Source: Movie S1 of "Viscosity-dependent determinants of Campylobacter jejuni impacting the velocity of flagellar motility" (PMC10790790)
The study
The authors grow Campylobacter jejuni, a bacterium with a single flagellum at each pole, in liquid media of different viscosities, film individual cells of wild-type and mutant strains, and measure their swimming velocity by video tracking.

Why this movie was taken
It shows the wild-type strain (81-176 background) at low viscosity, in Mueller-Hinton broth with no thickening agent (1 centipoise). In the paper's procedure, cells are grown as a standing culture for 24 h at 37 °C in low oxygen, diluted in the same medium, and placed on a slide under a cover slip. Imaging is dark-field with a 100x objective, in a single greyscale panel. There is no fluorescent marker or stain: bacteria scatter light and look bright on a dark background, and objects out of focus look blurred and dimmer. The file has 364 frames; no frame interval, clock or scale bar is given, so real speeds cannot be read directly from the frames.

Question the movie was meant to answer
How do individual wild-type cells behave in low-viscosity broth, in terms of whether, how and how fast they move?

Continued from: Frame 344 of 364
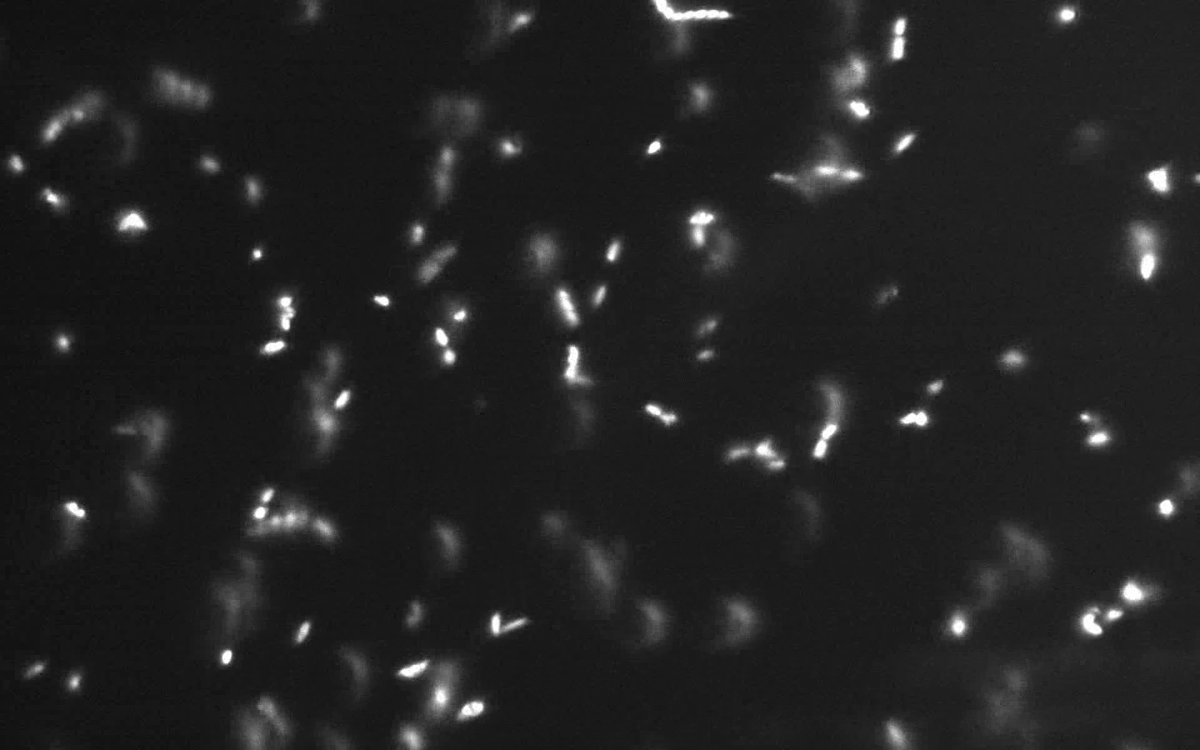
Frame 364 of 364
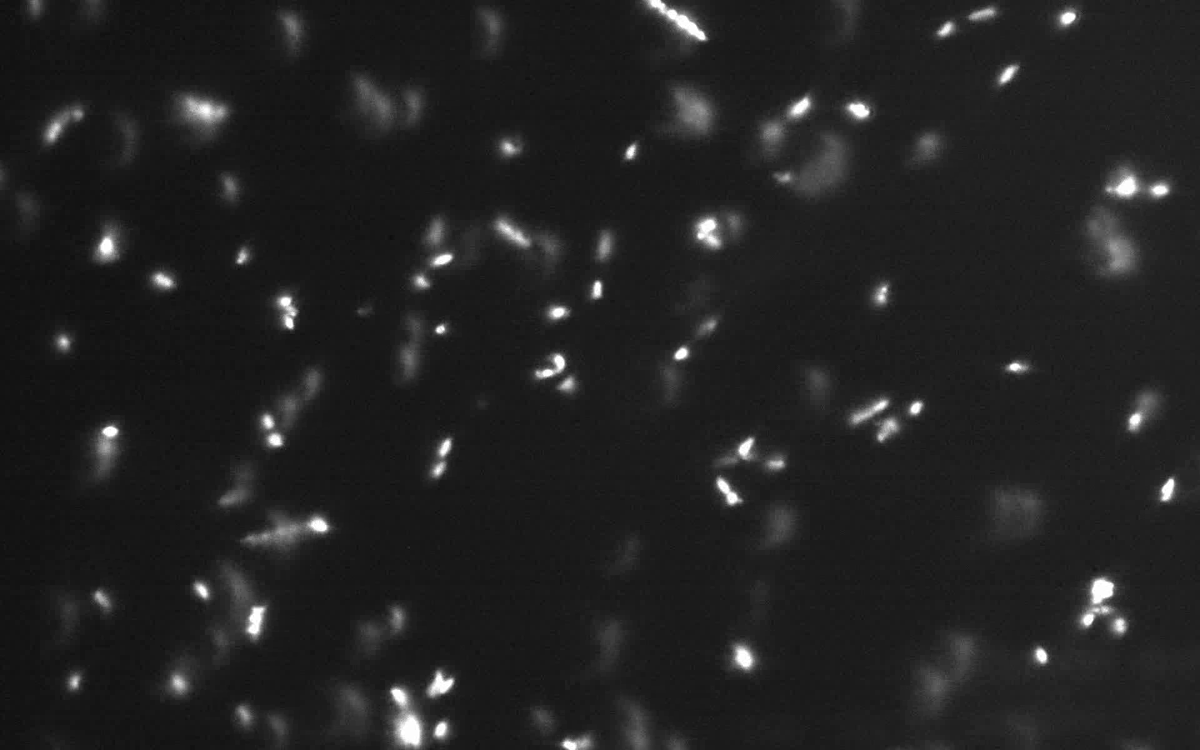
The wild-type cells swim to the end. The pair that had been held up against the lower-left beaded cell works free and travels on for about four lobe spacings, its gap held while a nearby clump stays fixed, so flow did not carry it. The lobe that reached the beaded cell first still leads, so the pair has slipped past an obstacle and resumed its run with the same end in front; this is not a reversal.

The pair from the central cluster travels about five lobe spacings on a smooth arc, so a joined cell can also steer steadily. At upper right, a pair that swam into view halts for about six frames, swings by roughly a right angle within one or two frames near frame 351, and sets off along its new axis. Its members then move apart, perhaps by late daughter separation. This stop and turn redirects the cell sharply without backtracking.

Overall, in thin broth many cells swim actively along smooth, often curved paths, broken now and then by reversals in which the body backs up without turning around. Motility varies widely and some cells stay immobile. Flagellar wrapping stays unresolved, and without a time scale only relative speeds can be judged.

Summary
Wild-type *C. jejuni* swims when ion-driven motors turn the flagellum at each pole. From other work, the leading filament can wrap around the body while the lagging one pushes, in about half of cells in plain broth and nearly all in viscous medium (PMC7332011); neither flagellum is resolved here. By frame 21 single cells swim along smooth arcs with the body axis following the path, and swimmers crossing in opposite directions by frame 40 rule out simple flow. Paths bend in both senses (frames 40–58, 248–272), and cells blur or sharpen as they move through depth (frames 82–149, 272–292). Some cells clearly reverse, stopping for one to a few frames and backing up without turning the body (near frames 11, 66, 90, 112, 155, 213, 225 and 231; probably 268). Some end-to-end pairs, probably undivided cells, travel efficiently (frames 201–248, 292–306), while a two-lobed cell mostly turns (frames 103–201), probably from unbalanced thrust. Many other contacts are temporary. A compact attached cluster whirls about a pivot for a little over three turns (frames 95–157), so attachment need not mean idle motors. Long beaded cells pivot or creep. At least six bodies keep the same place and orientation almost throughout frames 1 to 364, so they are probably stuck to glass. Swimming continues to the end with no obvious population-wide slowing.

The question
The movie answers this partly. Whether they move is clear: many wild-type cells swim actively in thin broth, while some stay fixed (frames 1–40 and throughout). How they move is largely answered: they make sustained, smooth, often curved runs with movement in depth (frames 124–173, 224–272, 306–332), interrupted by occasional sharp reversals (frames 1–21, 149–173, 201–248) and, in one pair, a stop and right-angle turn (frames 344–364). Reversals that cross other cells or lie out of focus cannot be counted, so their rate is uncertain, and wrapping cannot be seen. How fast is only relative: a good single swimmer covers about five to eight body lengths in some 20–25 frames (frames 1–21, 224–248), whereas the median tracked body, including stuck ones, covers about two in 20. Real speeds need a frame interval and scale, and any effect of viscosity needs the thicker-medium movies.

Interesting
Long beaded cells are poorly propelled. The central one pivots repeatedly and, if the tracking is right, shifts only four or five of its lengths over the whole movie, toward the lower left. Extra drag or weak, misaligned thrust could explain this, but many slow bodies drift the same way, about three quarters of them leftward, so some of its travel is probably passive (moderate confidence). Compare length with speed using labelled flagella, killed cells and a division inhibitor.

Turning sense can change when a cell reverses. One single cell retraces its own arc (frames 1–21), so it turns one way going out and the other way coming back. Mixed turning senses may therefore come partly from which pole leads, through unequal thrust or body shape; opposite glass surfaces are an alternative (low to moderate confidence). Three-dimensional tracking with fluorescent filaments, in shallow and deep chambers, would separate these.

Attached cells may keep their motors running. The compact cluster holds still, turns steadily in one sense at about 18 frames per turn, then stops as a swimmer reaches it (frames 95–157). A pinned cell driven by its own flagellum fits best (moderate confidence). At left, a three-body group absent in frame 1 is in place by about frame 53 and stays, rocking, to the end; early flagella-mediated adhesion or a settling clump could explain it. Tracking on coated and uncoated glass, with non-flagellated and paralysed mutants, would test both.

